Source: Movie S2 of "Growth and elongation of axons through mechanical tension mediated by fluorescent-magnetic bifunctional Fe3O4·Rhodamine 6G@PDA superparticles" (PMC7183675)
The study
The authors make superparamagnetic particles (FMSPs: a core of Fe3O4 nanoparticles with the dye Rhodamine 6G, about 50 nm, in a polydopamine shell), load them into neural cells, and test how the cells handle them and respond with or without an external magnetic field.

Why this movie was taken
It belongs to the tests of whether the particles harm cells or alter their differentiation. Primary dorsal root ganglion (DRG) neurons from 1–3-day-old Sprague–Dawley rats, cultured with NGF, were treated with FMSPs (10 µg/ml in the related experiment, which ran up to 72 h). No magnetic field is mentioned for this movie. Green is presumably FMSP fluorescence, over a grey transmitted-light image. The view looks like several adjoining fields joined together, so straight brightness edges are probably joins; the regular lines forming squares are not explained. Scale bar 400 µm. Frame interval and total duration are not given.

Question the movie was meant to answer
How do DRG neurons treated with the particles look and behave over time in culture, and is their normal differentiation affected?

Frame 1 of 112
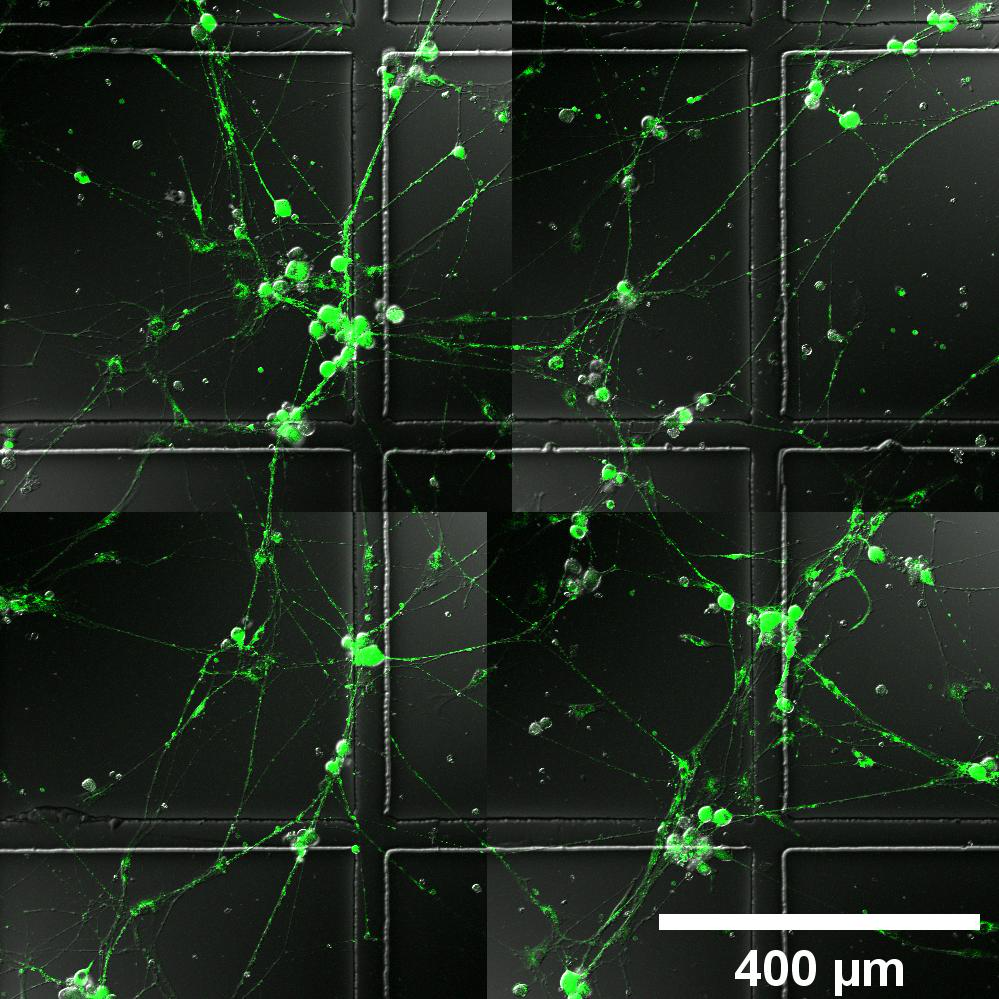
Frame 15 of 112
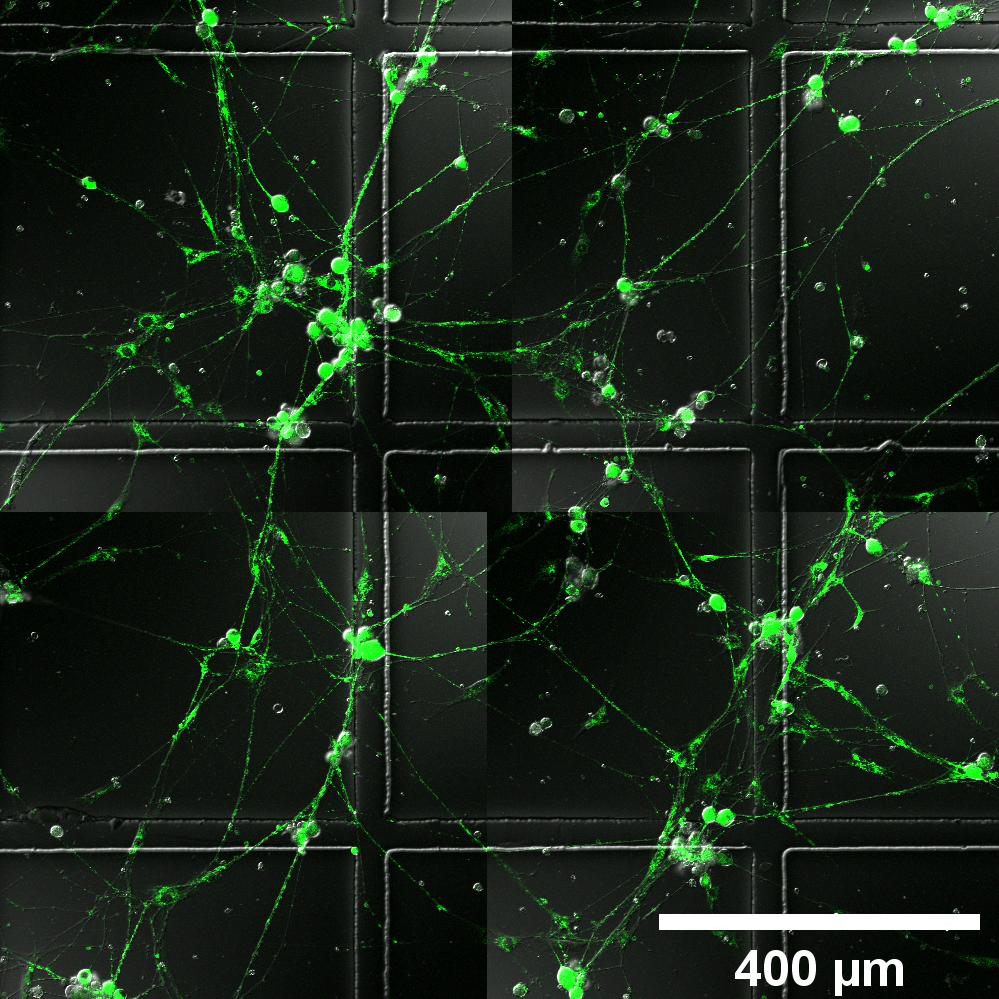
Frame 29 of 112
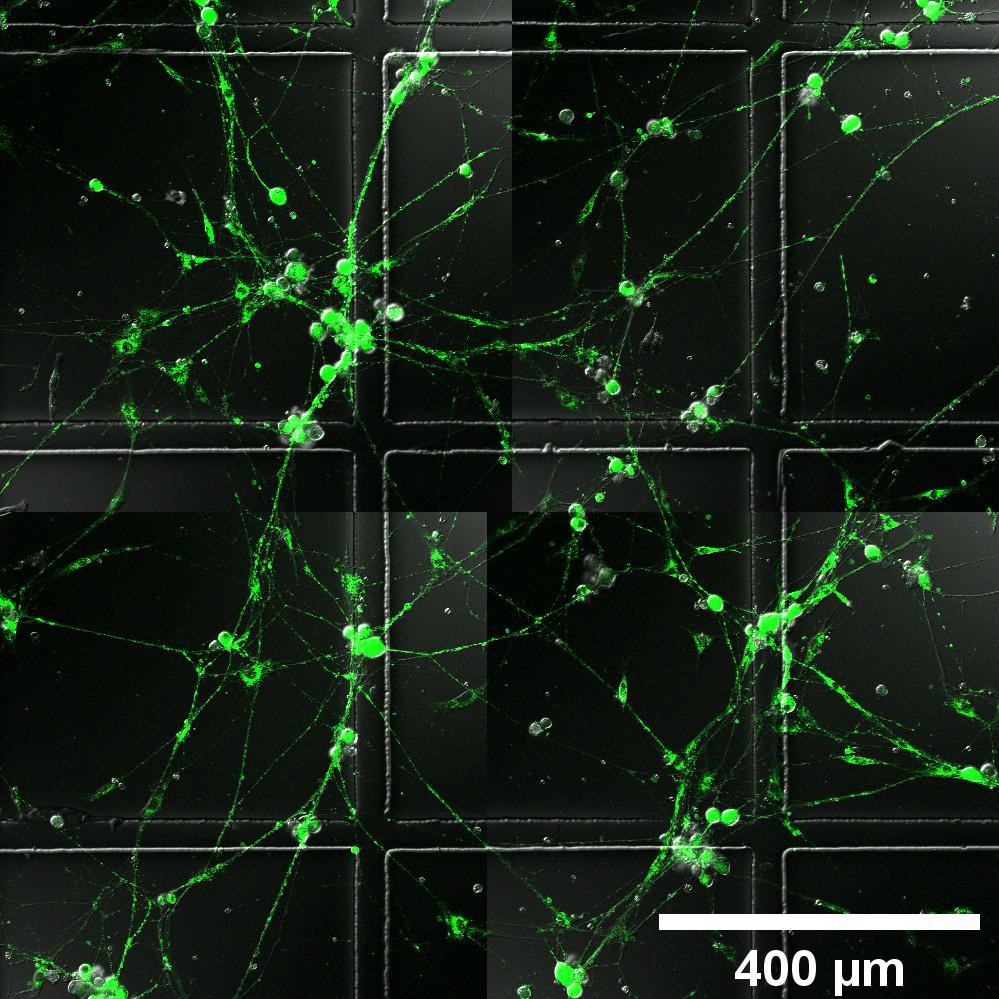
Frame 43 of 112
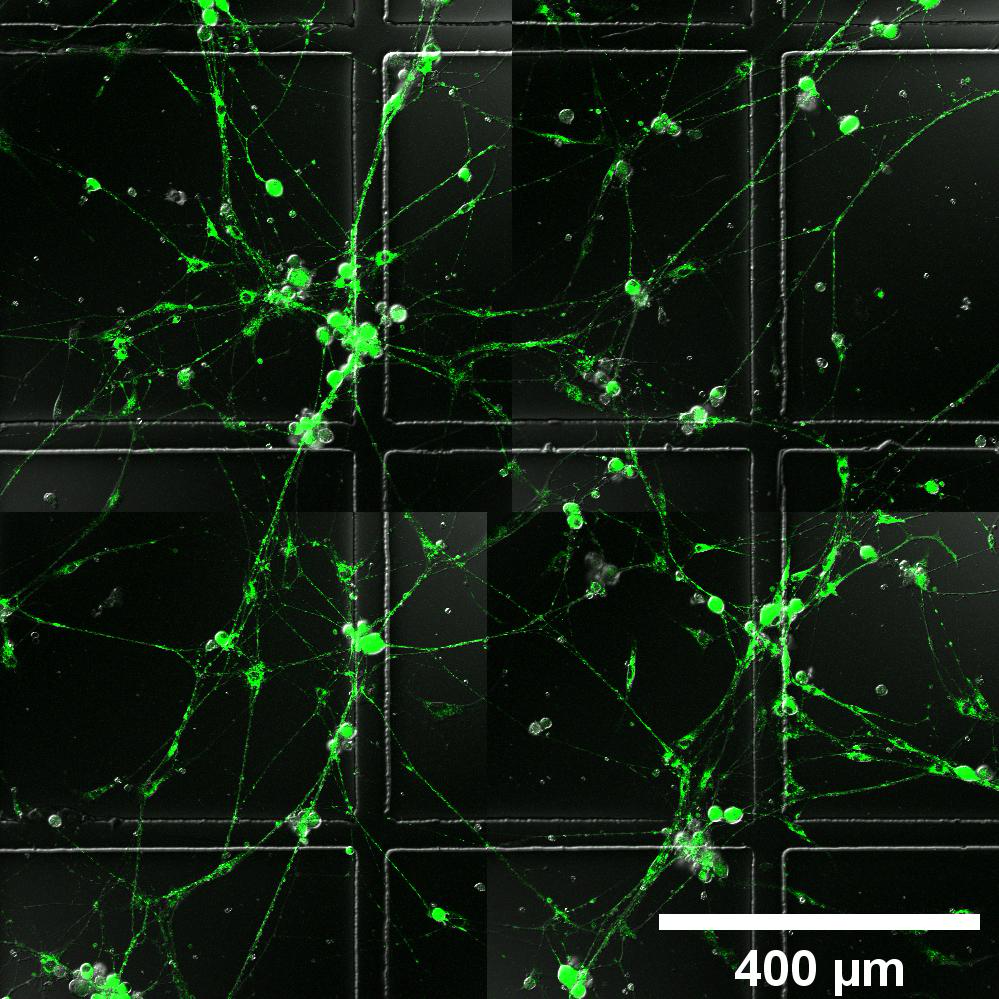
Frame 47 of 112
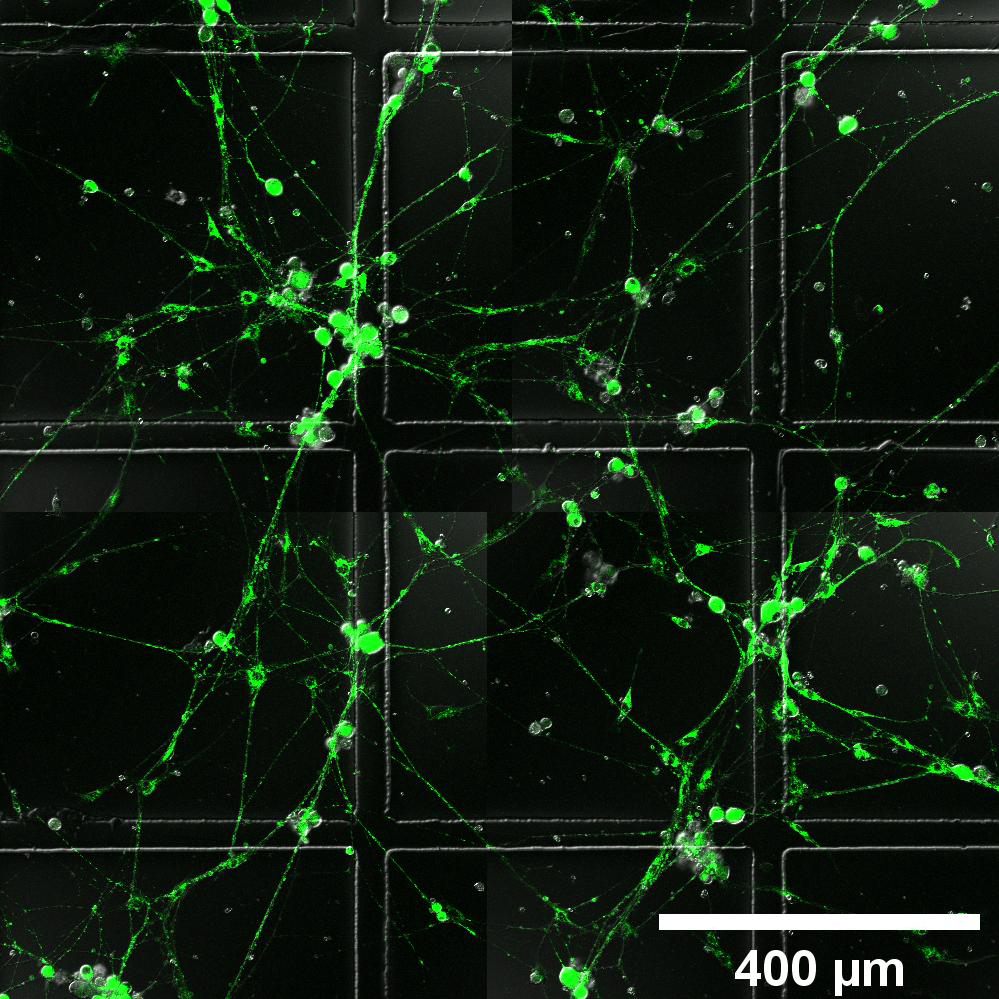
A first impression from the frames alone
A cell with almost no FMSP signal divides and re-spreads, giving an internal comparison for the loaded cells. Seen in frames: an irregular grey cell (frames 4–10) is round by frame 13, a doublet by frames 15–20, and spread again by frames 26–29. A slender grey cell is there at frames 32–35. The notes do not describe this event, and it comes before their first listed division. Its rounding-to-doublet time falls within or below the 4–10 frames reported for loaded cells. Inference: the particles do not grossly slow division in the loaded cells. It also shows that some dividing cells stay nearly free of signal among loaded neighbours, which points to differences in uptake.

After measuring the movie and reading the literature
A nearly particle-free cell divides beside loaded neighbours
In a rat sensory-ganglion culture given fluorescent magnetic particles, one cell with very little particle signal rounded up, split and re-spread, but one such cell, with no untreated culture to compare, cannot show whether the particles change division.

Whether particles slow division cannot be tested here: there is one nearly unloaded division, no untreated culture of this view and no nuclear or cell-type marker.

What is seen is clear. A dim elongated cell crawls onto open substrate, becomes a smooth sphere at frame 11, cleaves at 15, stays a pair of spheres to 22 and re-spreads at 23-24. The pair overlaps as one mass until about frame 31; then two slender cells move apart. This fits mitosis far better than blebbing or chance contact, although the link through the overlap rests on continuity.

The particle signal is very low. Green excess is 5.0-5.4 when round and 7.0-8.6 after re-spreading, against 4.5-5.4 in nearby background. It is above background in 30 of 30 frames, so 'almost no signal' is right and 'none' is not. Eight loaded round cells read 53-133. Focus can hide green in a sphere: one other cell falls from 14.5 to 5.9. The target, however, is dim when flat too.

The comparison is weak. By eye, eight loaded cells took 4, 4, 4, 5, 5, 6, 6 and 12 frames from rounding to cleavage, three of them in crowded places. The target took 4, tying the fastest; 5 of 8 loaded cells were slower. For re-spreading, 2 of 5 loaded cells were faster than the target's 8-9 frames and 3 of 5 slower, including one pair still round after more than 32 frames. These numbers overlap; they neither show nor exclude slowing.

No other movie supplies a repeat. In S1 the arrowed dividing PC12 cell looks weakly loaded at frame 1 (8.5 against 23-52) but reads 15.8 at frame 23, near an undivided cell at 18.8. S3, S6, S7 and S8 were only sampled.

The paper describes S2 as neurite outgrowth and network formation, and division only in PC12 cells. Fig. 3b shows grey cells among green ones without comment. The embedded image of Fig. S1 could not be seen.

Low uptake needs no special cause. Rat spinal-ganglion Schwann cells and fibroblasts took up magnetic particles in about 61% and 58% of cells (PMC3326704), and particle redistribution at mitosis is described (PMC5634699). Cell type and the cause of low uptake here are inferred.

Conclusion: a real and ordinary division of one poorly loaded cell. It illustrates uneven uptake, which is known, and does not show that loaded cells divide normally.

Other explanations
1. Blebbing or dying cell, or two touching cells. Against: one sphere splits and two spread cells result. For: no nuclear marker. About 3%.
2. Loaded cell out of the fluorescence focal plane. For: another rounded cell falls from green excess 14.5 at frame 92 to 5.9 at frame 108, so a low value in a sphere alone proves little. Against: the target is also dim when flat, at frames 3-10 and 24-32. About 4%.
3. Bleaching or display scaling. Against: neighbours stay bright in the same frames and tile. Under 1%.
4. Dilution of particles by earlier divisions, late arrival, or a low-uptake cell type. Compatible with the best explanation; cannot be separated here.
5. Particles slow division or re-spreading. For: 5 of 8 loaded cells took longer than the target to cleave and 3 of 5 longer to re-spread, L1 by far (12 frames, then more than 32 still round). Against: 3 of 8 tie and 2 of 5 re-spread faster; most differences are 1-2 frames, near reading error; attachment and crowding differ. Cannot tell; about 10%.

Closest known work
PMC3326704 (opened, passages only) is the nearest: rat spinal-ganglion Schwann cell/fibroblast cultures with green fluorescent magnetic particles, uptake in 61.1% of Schwann cells and 58.1% of fibroblasts after 24 h. Same: source tissue, similar dissociation enzymes, particle class, unloaded cells among loaded ones. Differs: fixed cells, other particles and a higher dose (50 µg/ml), no division timing. It also found fewer Schwann cells after exposure, so it does not support harmlessness.
PMC5634699 (opened, passages only): TiO2 particles in two cell lines, time-lapse, with random redistribution of particles to daughters at mitosis. Same: particles followed through division. Differs: cell lines, no unloaded comparison.
PMC3241675 and PMC2869227: search abstracts only, not opened; Schwann cell proliferation along sympathetic axons, and uneven uptake in mixed neural cultures.
A paper on magnetic particle inheritance in dividing neural cells is recalled from memory and was not returned by search: an untested lead.
Left as new: one live example of a nearly unloaded cell dividing, with these particles.

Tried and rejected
Automatic detection of transient round objects returned up to about 90 candidates, mainly migrating cells, debris and clumps, so divisions were picked and timed by eye. Load was not correlated with duration: one unloaded case, and green is affected by focus and saturation. The daughters were not followed to the end: one reaches the upper cluster by about frames 57-66 and is lost. Automatic target tracking gave 19.4 and 14.8 at frames 2-3 because it locked onto a bright neighbour at the search edge; segmentation gave 5.4 at frame 3. Three other dim flat cells read 4.4, 10.9 and 13.4, but I chose them by eye and the lowest may be off the cell. S1 was first taken as a repeat and withdrawn. Frame interval is unknown, so no times in minutes.

